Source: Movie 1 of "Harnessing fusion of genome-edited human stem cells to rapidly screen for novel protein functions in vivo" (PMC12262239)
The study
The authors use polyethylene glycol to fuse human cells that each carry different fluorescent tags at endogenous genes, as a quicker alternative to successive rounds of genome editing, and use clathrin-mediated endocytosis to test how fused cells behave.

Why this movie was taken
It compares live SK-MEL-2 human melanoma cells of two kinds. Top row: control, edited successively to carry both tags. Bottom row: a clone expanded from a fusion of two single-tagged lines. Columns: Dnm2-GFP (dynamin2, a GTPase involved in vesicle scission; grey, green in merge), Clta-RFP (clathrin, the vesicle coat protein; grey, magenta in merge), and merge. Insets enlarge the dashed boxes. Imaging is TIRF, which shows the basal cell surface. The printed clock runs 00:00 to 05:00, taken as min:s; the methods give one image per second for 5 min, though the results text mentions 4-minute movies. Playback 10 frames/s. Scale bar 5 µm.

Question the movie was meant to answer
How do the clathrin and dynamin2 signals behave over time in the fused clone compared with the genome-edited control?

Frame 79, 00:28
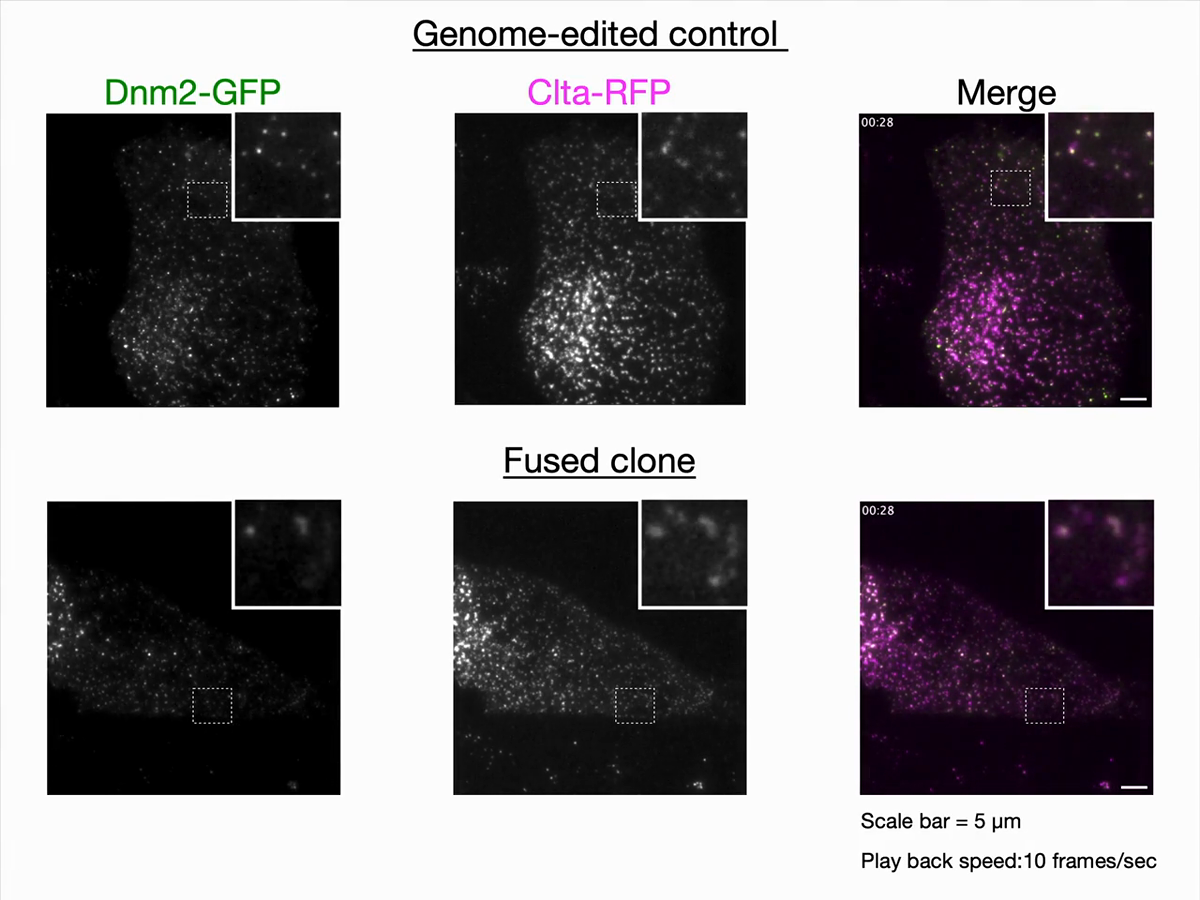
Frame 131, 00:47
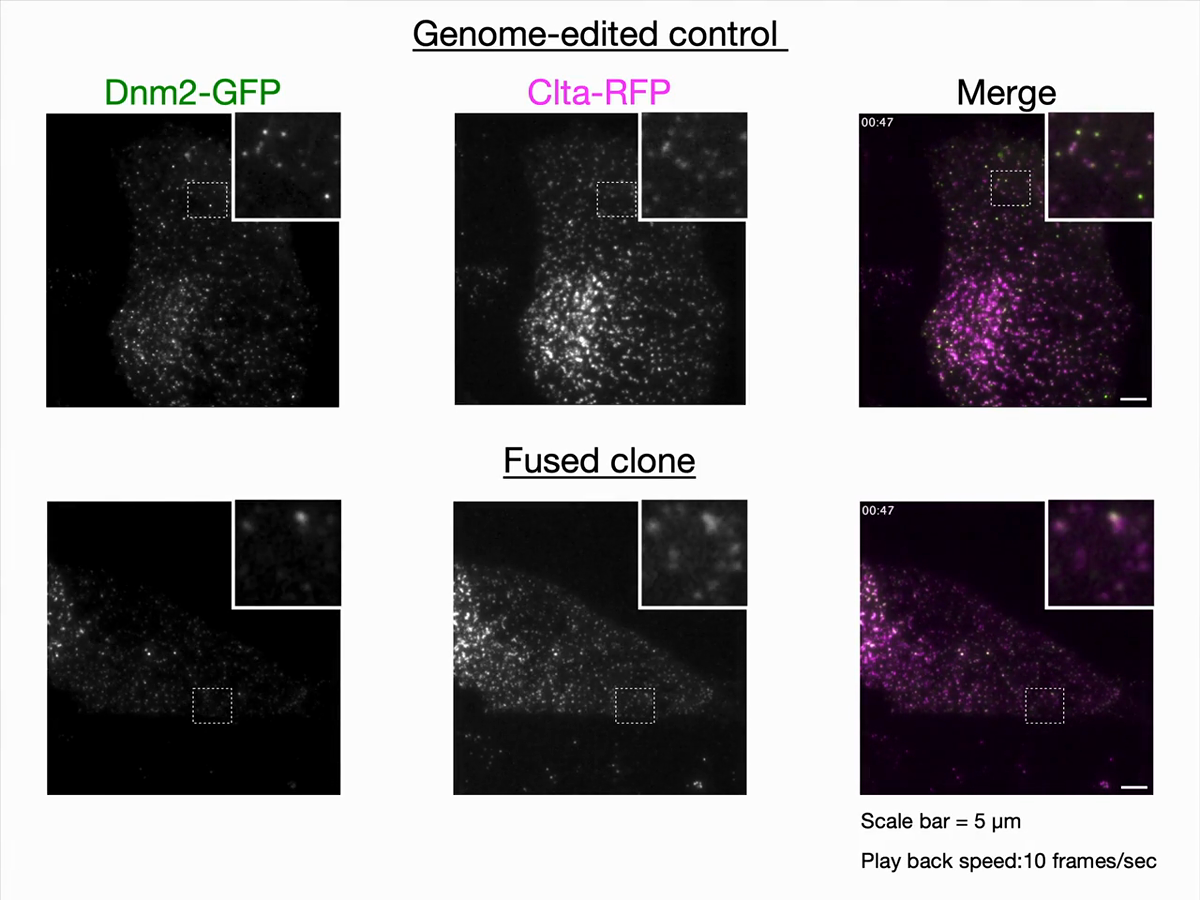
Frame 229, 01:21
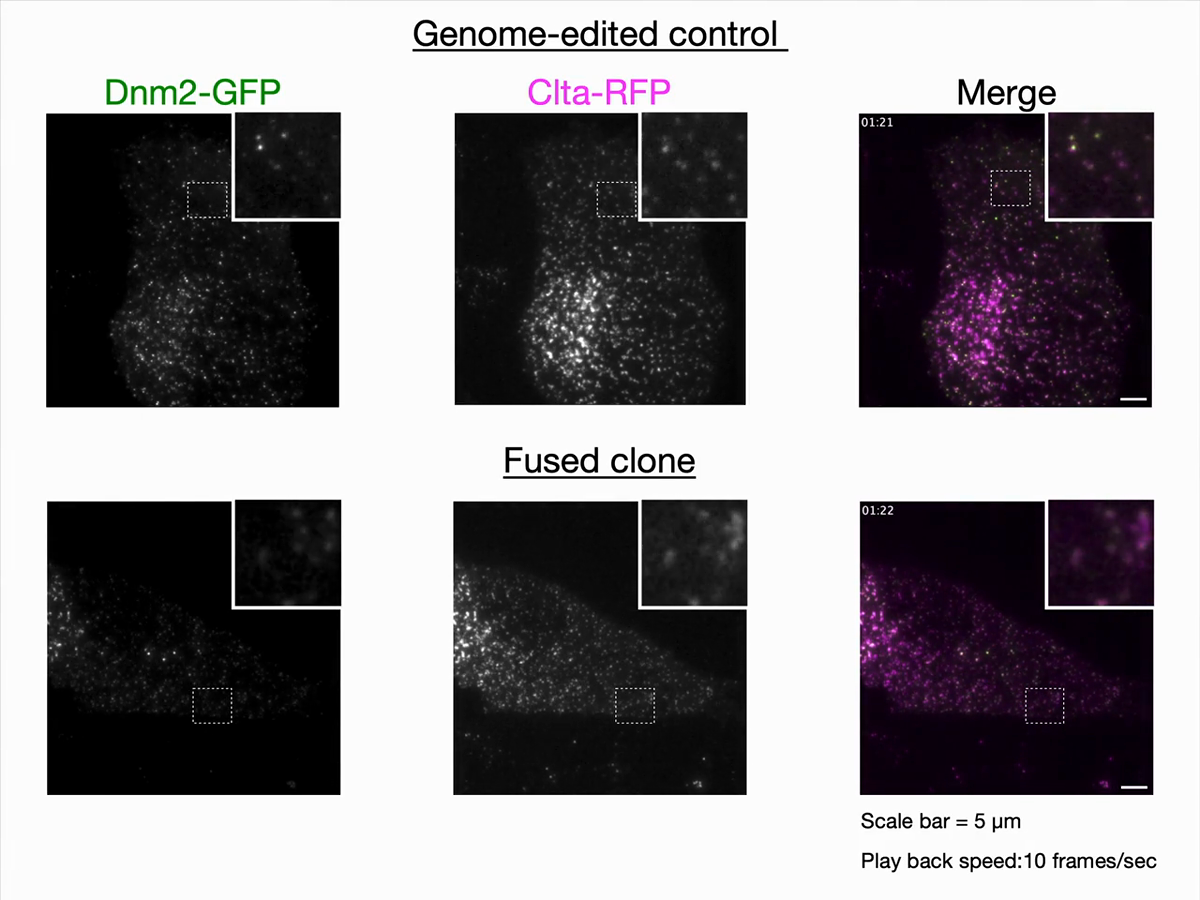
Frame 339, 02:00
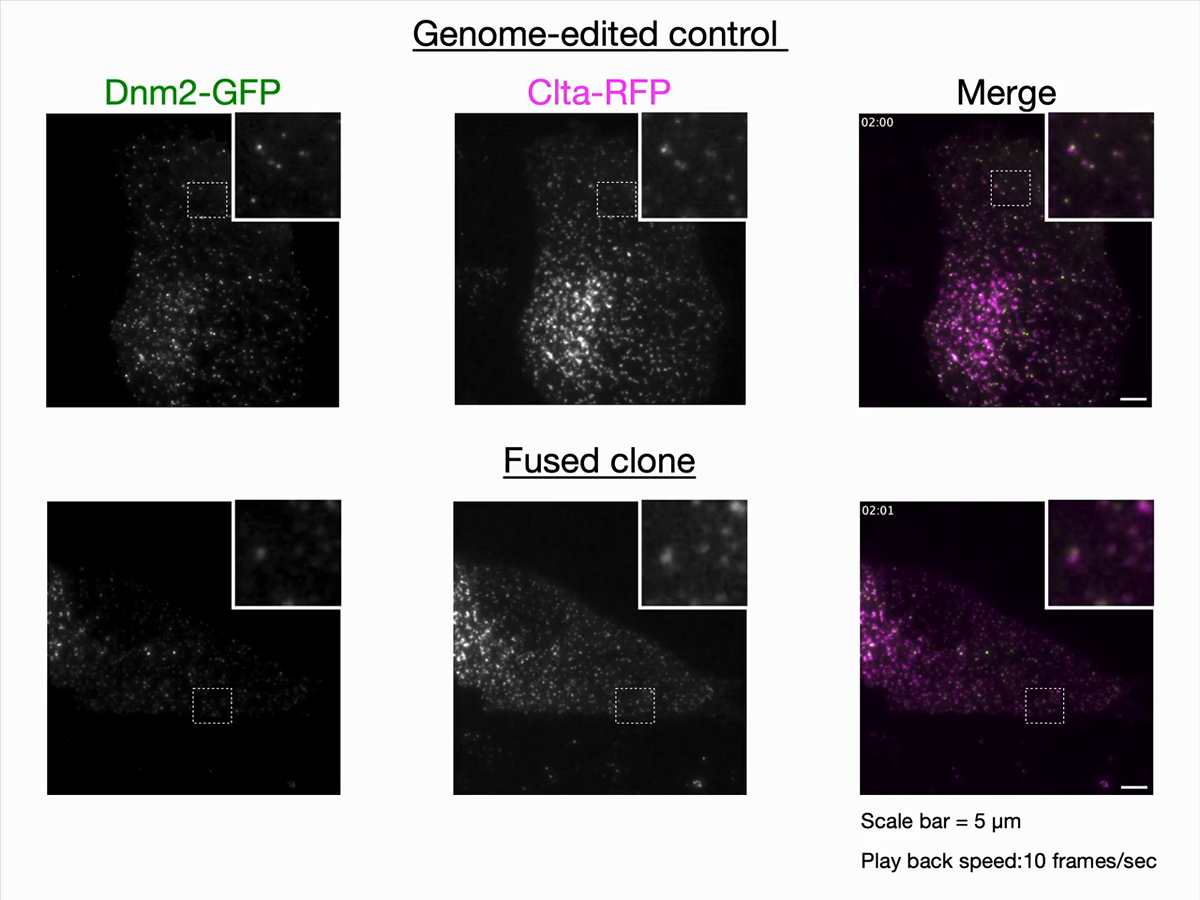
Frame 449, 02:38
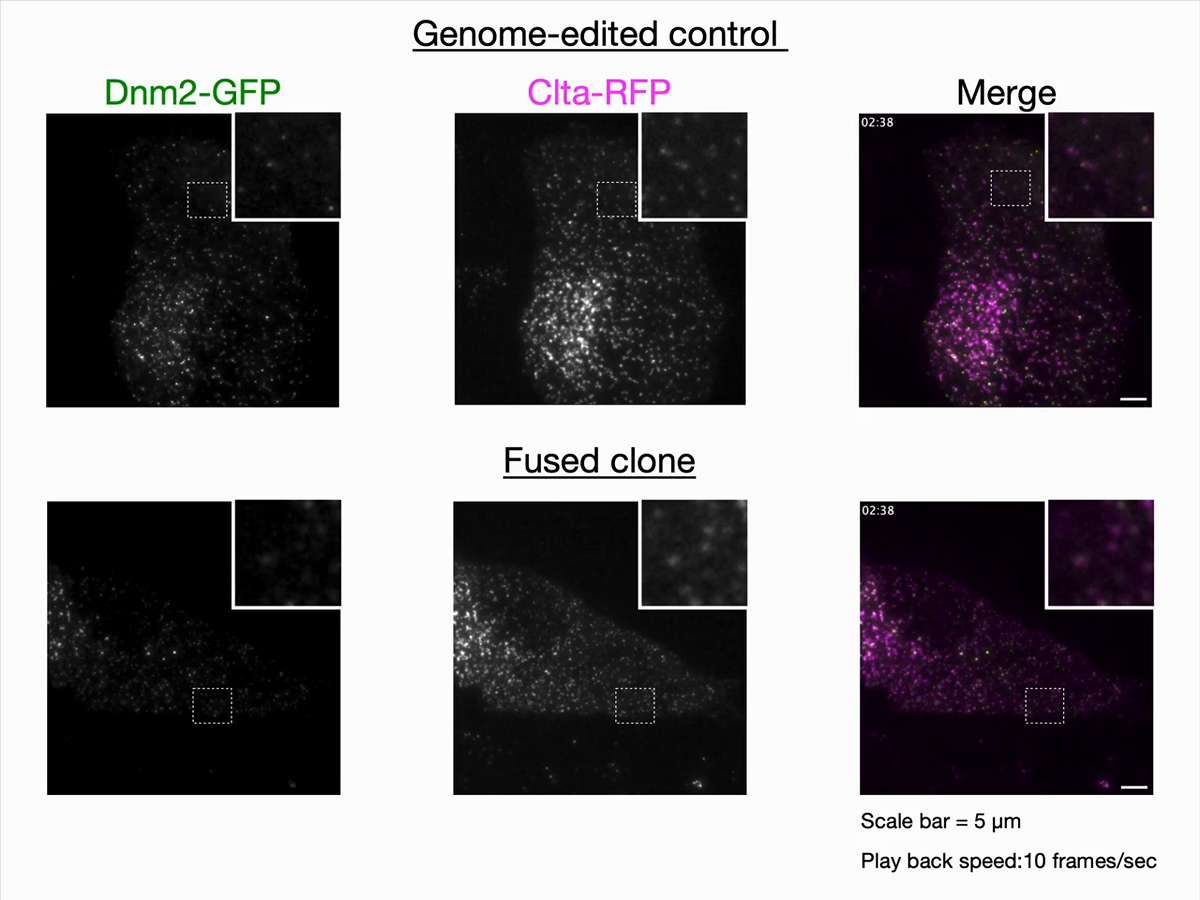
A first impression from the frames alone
A zone nearly free of coats opens beside the crowded clathrin region and does not refill. Frames: clathrin and dynamin2 spots thin out together in part of the clone's interior, mostly between about 00:20 and 01:20, and remain sparse to 05:00. A smaller gap appears later next to the control's crowded region. Both proteins go while the neighbouring crowded coats stay, so the loss is regional and not simple bleaching of one label. Inference: the ventral membrane may have lifted out of the TIRF field, perhaps under the nucleus, or pit initiation may have fallen locally through lower PI(4,5)P2, higher membrane tension or stronger adhesion nearby. A similar gap in two separately made cells makes an accident less likely and raises the possibility of a response to illumination.

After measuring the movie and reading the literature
A moving dim patch that later refills
Under one of the two filmed cells, a dim patch that was present from the first seconds shifted about 2.5-3 micrometres; where it moved in, clathrin spots faded and temporarily fell by about a third, then returned to their starting number before the film ended.

What cannot be tested comes first: this movie has no marker for the nucleus, membrane or height, and no lower light dose. The cause is therefore inference. The pattern is in 1 of 2 cells.

In the fused clone, a rounded patch beside the crowded clathrin region is dim in the clathrin channel, with background about 0.4 of the cell interior. It is there in the first 4-24 s, so it does not open later. It shifts 2.5-3 um towards the crowded region by about 200 s. The direction holds at all five cut-offs tried, and shared drift along that axis is at most about 1 px.

I first concluded that coats only dimmed, because a fixed disc kept its spot count (38 to 37 per 100 um2). Following the ground that the patch newly covers changed this. There, clathrin spots fall from 44 to 28 per 100 um2 by 144-164 s. Dimming the early images to a quarter of their brightness would still leave 36. The drop is unusual for this cell (rank 0.005), although the ground was chosen for being dim and the comparison areas overlap. So the first reader was right that spots thinned, but wrong that the zone became nearly empty.

The reader was also wrong that it does not refill. The same ground holds 41 spots at 224-244 s and 45 at the end, as at the start, though fainter. Ground that the patch leaves gains spots overall, with one dip on the way.

The dynamin2 panel overstates the gap. Its display falls to black: outside the cell within 20 s, and in 64% of pixels in the steadily covered part by 184-204 s against 2% in a reference area. How much dynamin2 really went cannot be measured. Bright lasting spots bleach in most areas too.

The control cell's supposed counterpart dims without losing spots (36 to 35 and 38 to 42). It is not a second case and gives no support for a light response. Another cell type's movie shows no such patch, but is a weak comparison.

Membrane slightly farther from the glass, perhaps with the nucleus or another organelle above, best fits spots and background fading together. Against it, simple dimming does not explain the whole fall in count, so local loss of coats stays open.

The source paper shows stills, kymographs, persistent-track ratios and aligned curves, with no regional analysis (Figure 1; Figure S1). The nearest opened work uses TIRF dimming to follow how far single coats move from glass (PMC2731173). What is left as new is one travelling, refilling patch in one cell.

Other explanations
1. Pit initiation temporarily falls locally (tension, lipid, adhesion). For: spot count falls more than simulated dimming (28.3 against 36.0-41.7); patch density low early. Against: diffuse background falls too; simple disc scan at the patch shows no loss; new-pit count uninformative. About 0.2.
2. Bleaching plus display clipping alone. For: persistent spots fall to about 0.1-0.35 of start in most areas (control W keeps 0.56), debris to 0.18; green clips within 20 s. Against: clathrin counts recover (28.3 -> 44.6) and background rises on one side, which bleaching cannot do. Explains much of the green and overall dimming; about 0.1 alone.
3. Chance and selection: territory chosen for dimness, one cell, overlapping comparison areas. About 0.1 for the thinning.
4. Response to light. Patch present from the first seconds, control counts hold, no lower-dose comparison. Under 0.03.
5. Drift: debris and crowded coats move at most about 1 px in x by 204 s while the patch moves 13-15 px. Disfavoured. Out-of-focus change over the whole field would not be local.

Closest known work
Nearest opened: PMC2731173 (opened, passages only): uses the fall of TIRF against widefield signal to measure how far single clathrin pits and plaques move from the glass. Same: a coat farther from the glass dims in TIRF. Different: single sites, not a patch of 50-90 um2. PMC10787898 (opened, passages only): maps basal membrane height and fluctuations in HeLa by interference reflection and follows endocytic puncta in TIRF during induced de-adhesion, where puncta increase. Different: induced, and no travelling patch. Seen only as search results, not opened: PMC9532848, PMC5789089, PMC4550233, PMC4595625. Left as new: a spontaneous dim patch that shifts over minutes with temporary loss of detectable coats and refill, in 1 cell; ten searches at most, of titles and abstracts, cannot show it is unreported.

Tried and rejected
My first conclusion, 'no coats lost, only dimming', came from a fixed disc and a simulation in another area; following the territory that the patch moves into overturned it. A fixed ellipse at x88,y102 missed the later patch centre. New-pit counting too sparse. A green/red depth ratio was not possible because green clips and display gamma is unknown. Late patch area is not used as evidence because it depends on the cut-off. A cut of 1 has a false floor of 11 per 100 um2, so the cut of 2 (floor 0.7) is used.

